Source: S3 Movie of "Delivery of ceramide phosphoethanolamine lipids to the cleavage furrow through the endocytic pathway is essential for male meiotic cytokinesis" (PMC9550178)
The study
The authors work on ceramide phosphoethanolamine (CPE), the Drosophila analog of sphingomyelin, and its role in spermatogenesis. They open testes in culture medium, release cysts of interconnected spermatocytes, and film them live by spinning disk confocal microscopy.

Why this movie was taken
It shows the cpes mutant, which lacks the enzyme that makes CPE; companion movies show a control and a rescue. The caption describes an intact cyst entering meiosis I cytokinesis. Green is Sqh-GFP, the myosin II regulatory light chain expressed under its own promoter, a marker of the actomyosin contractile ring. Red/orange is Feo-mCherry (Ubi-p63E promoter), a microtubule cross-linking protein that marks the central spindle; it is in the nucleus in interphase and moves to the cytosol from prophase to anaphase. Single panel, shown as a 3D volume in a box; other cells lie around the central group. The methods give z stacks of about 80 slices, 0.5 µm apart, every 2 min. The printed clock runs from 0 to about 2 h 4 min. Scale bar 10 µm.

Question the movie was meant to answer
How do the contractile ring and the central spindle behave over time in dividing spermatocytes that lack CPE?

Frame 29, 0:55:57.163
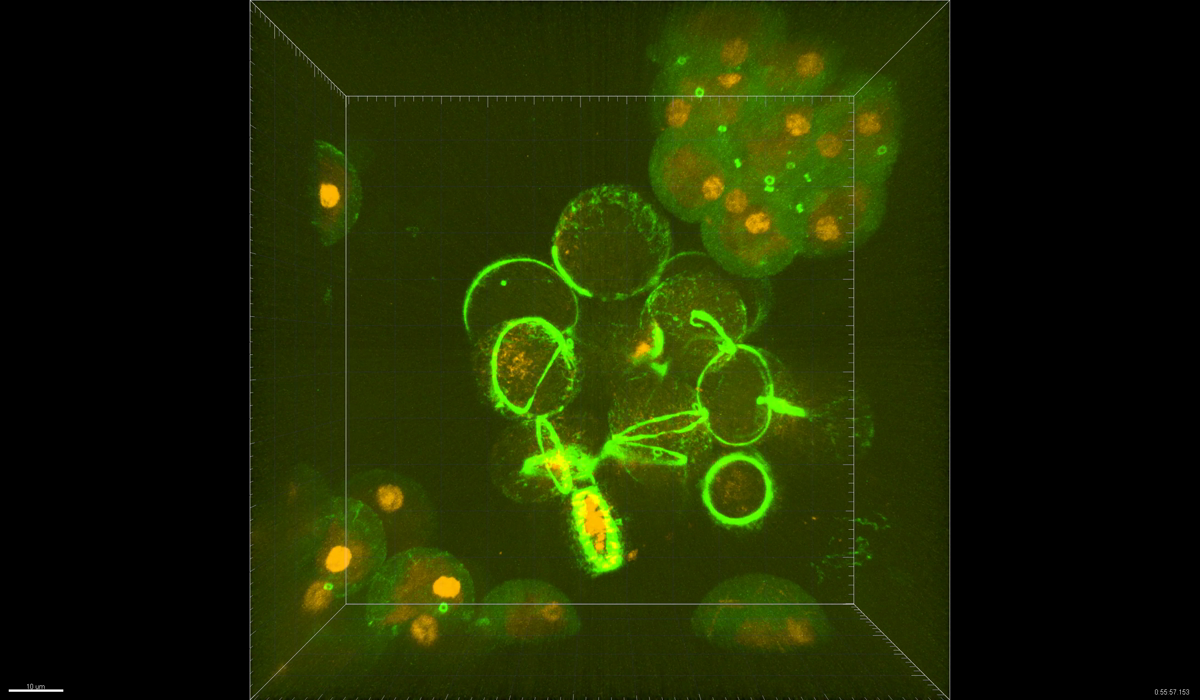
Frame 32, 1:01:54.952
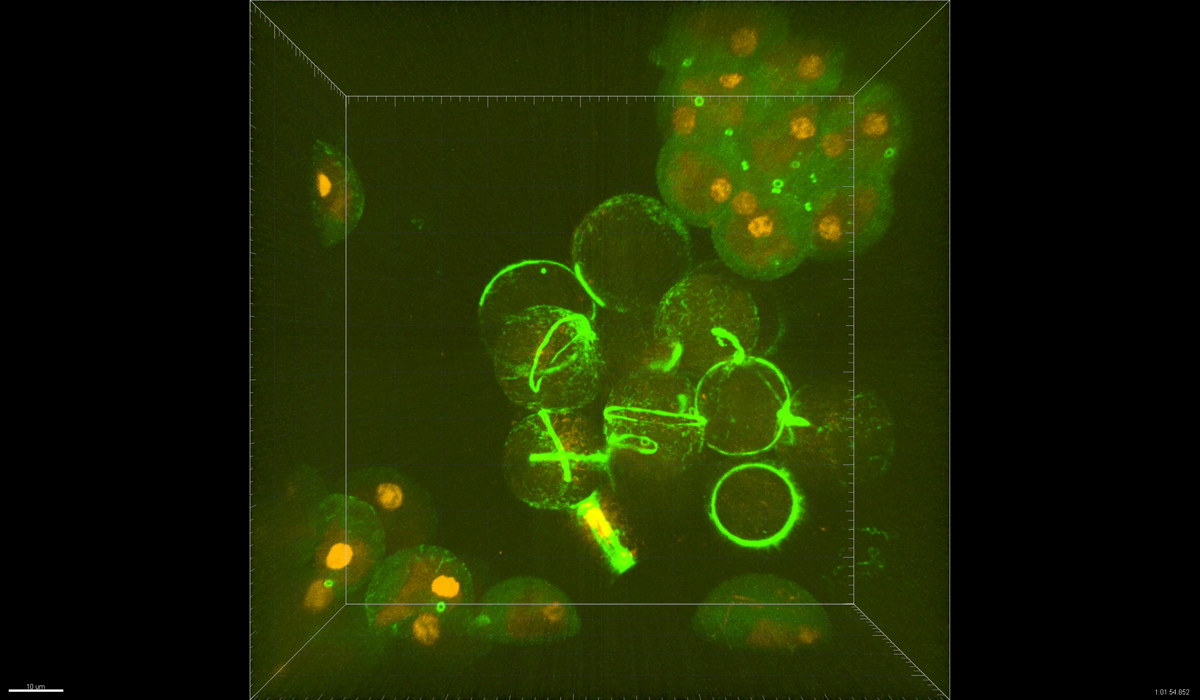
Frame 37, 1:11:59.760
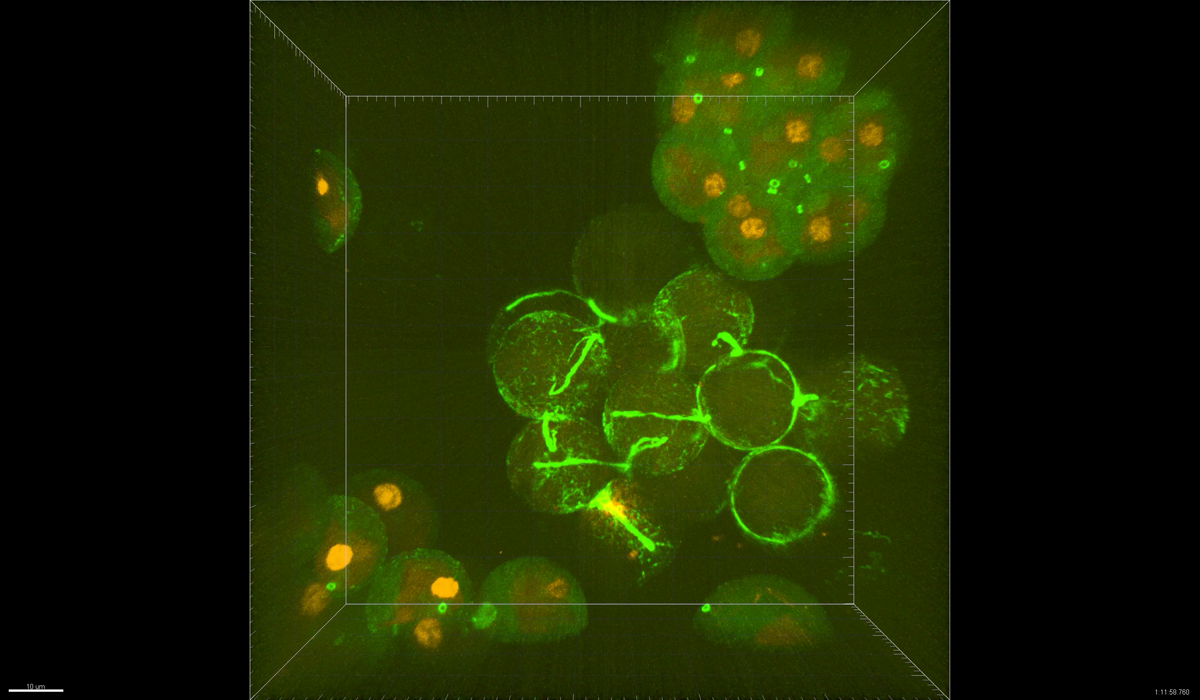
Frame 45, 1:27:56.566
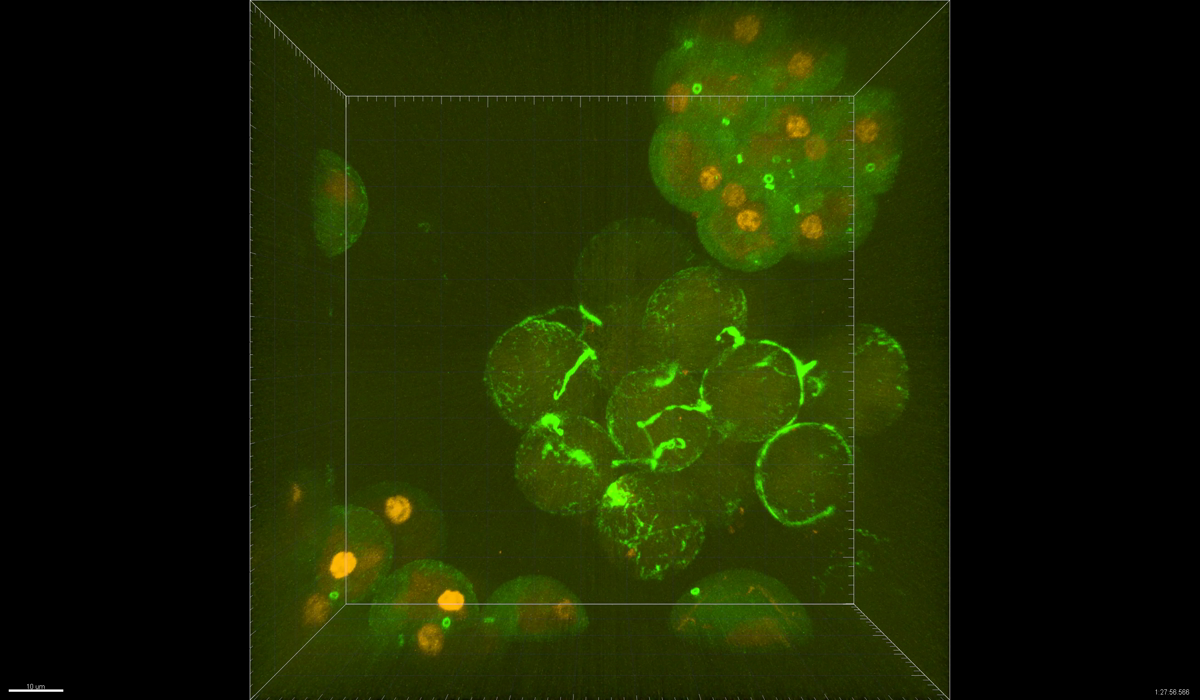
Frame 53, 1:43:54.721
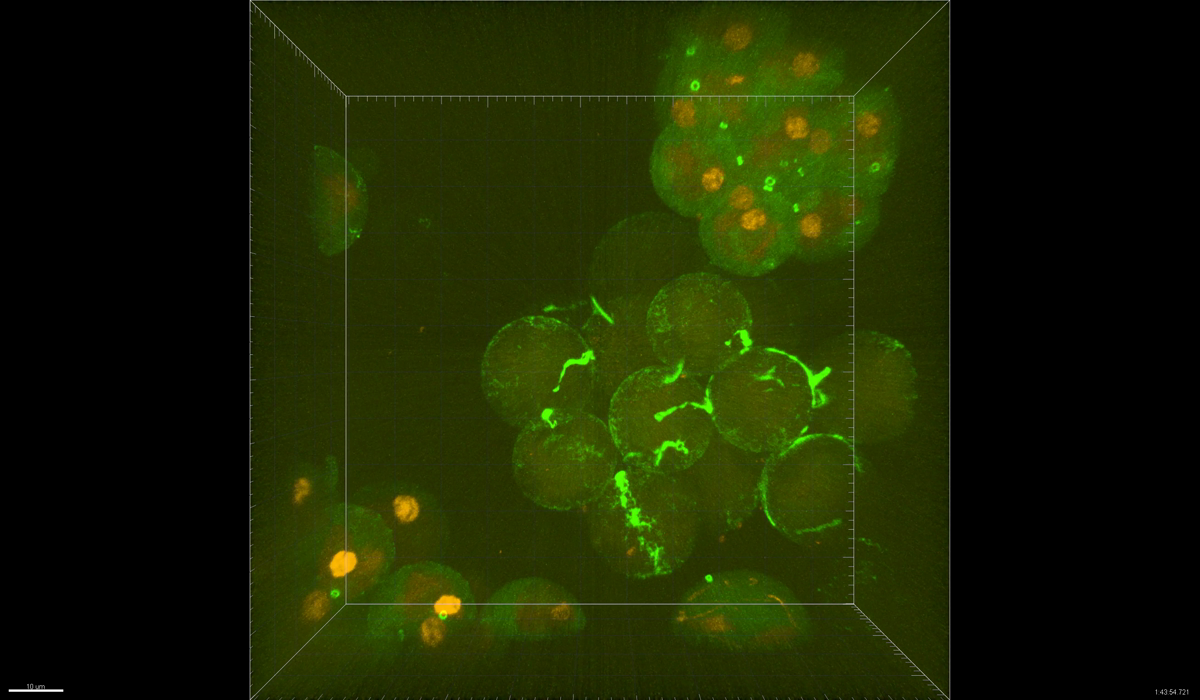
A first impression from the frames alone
Broken rings retreat toward cell-contact sites, where myosin survives longest. Seen: several remnants keep one end at a neighbour contact while the other end shortens or is lost. Examples are the hook and the central bar beside the upper right-hand ring, the clump at the top of the left-lower cell, the latest cell's upper clump, and the short bar between the top cell and its left neighbour. The top cell's ring failed on its outer upper-right side and kept an arc toward its left neighbour. Inference: old canals or junctions may be strong anchors, and the free membrane may be where anchorage fails without CPE. This would make the defect spatially selective within each ring.

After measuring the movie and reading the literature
Failed division rings often shrink toward cell contacts
In one group of fly sperm-forming cells lacking the lipid CPE, failed myosin division rings let go on one side and about 9 of 14 final pieces (counted by eye in a flat view) end where the cell touches a neighbour, but the rest do not, and what holds them there was not tested.

What holds the broken rings was not tested: these are rendered projections without a membrane, septin or adhesion marker, and no blind 3D count was possible. The claim below concerns one cpes mutant cyst.

Spermatocytes divide while joined in a cyst, and normally each myosin ring closes into a small canal; control and rescue movies show this, with older canals persisting beside the new ones. In the mutant the rings form, constrict partway and open again. At the last frame about 9 of 14 myosin remnants end at a projected neighbour contact, counted by eye; about 5 do not or are ambiguous.

Three clear bars, selected for their clarity, each lose one end while the other persists at a contact: the left-lower bar shortens from 81 to 12 px, the left-cell bar from 77 to 29 px, and the central bar from 101 px to a short remnant. I placed the contact points by hand, so only the one-sided shortening is informative. Of four rings seen face-on, the contact-to-elsewhere intensity ratio rose in three and not in the fourth. Only the top ring is significant alone (p 0.022; the others 0.056, 0.100 and 0.511); together p is about 0.02, rising to 0.08 when one ring is dropped. The top ring kept its arc at one of two contacts and largely lost the other. Overlapping signal from two cells favours a positive result.

The second cpes ring movie, with anillin, repeats one-sided loss but does not establish contact bias: of three readable rings, two keep arcs facing the cyst interior and one keeps an arc on its outer free edge.

Canal-like myosin spots lie at or near all three contacts inspected before division, and at two of these the neighbouring rings later meet. I inspected those contacts because remnants ended there, so this has no baseline. Old canals as anchors, lasting canal myosin, and compression by neighbours all remain possible.

The source paper reports detachment, 'sliding and dumping to one end' and destabilisation at one end, and counts them in Fig 4B, without giving the site in the text and figure examined. The nearest paper opened shows myosin, anillin and septin lost from one side in Sar1-depleted spermatocytes and suggests a cadherin role. One-sided failure is therefore known. What is left as new is a tentative bias of the retained side toward neighbour contacts, worth a 3D count in the original stacks.

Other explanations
1) One-sided detachment with the retained side random; contacts are common in a packed cyst. For: 5 of 14 remnants off contacts, S21 ring D, marginal p, chosen examples. Against: combined p about 0.02, the right ring's late maxima near its four contacts. About 0.35.
2) Overlap: two cells' myosin plus persistent canal myosin, which also outlasts rings in the control. For: canal-like spots at frame 1. Against: contiguous bars shorten toward the point. As sole cause about 0.15; contributes to clumps.
3) Neighbour compression or shielding keeps ring membrane at contacts without a special anchor. Not separable here; about 0.2, overlaps with anchoring.
4) Uneven myosin or off-centre spindle remnants set the surviving side. Not measured; about 0.15.
5) Bleaching, saturation or drift: under 0.05. Rivals are not mutually exclusive, so these do not sum to one.

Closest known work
Nearest opened: PMC11050551. In Sar1-depleted Drosophila spermatocytes MLC-GFP, anillin and septin rings form, then vanish from one side while part stays on the other, and the furrow regresses; DE-cadherin is suggested as a stabiliser. Same: one-sided ring loss in male meiosis. Left as new: only the bias of the retained side toward neighbour contacts, in one cyst. PMC9550178 (source, opened): dumping to one end, no site given. PMC3758542 (passages only): asymmetric furrow ingression and mislocalised anillin in Syndapin mutants; no contact relation in those passages. Abstract openings only: PMC4029619, PMC4006750, PMC5303273, PMC4631508 (ring or furrow defects), PMC12916326 (loose-ended contractile band anchored by cytoplasm, different system).

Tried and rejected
Bleaching/saturation as cause. A rule that all remnants end at contacts: rejected (about 5 of 14 do not; S21 ring D). Upper-left ring: gives no support (p 0.51, ratio 1.15 to 1.13), and is overlapped by the cell beneath. Base gap of the bars as evidence of anchoring: discarded, circular. S21 unrolling as a formal test: not usable, bright endosomes. S6: no ring marker. Six literature searches found no report linking the retained ring side to contacts or canals.

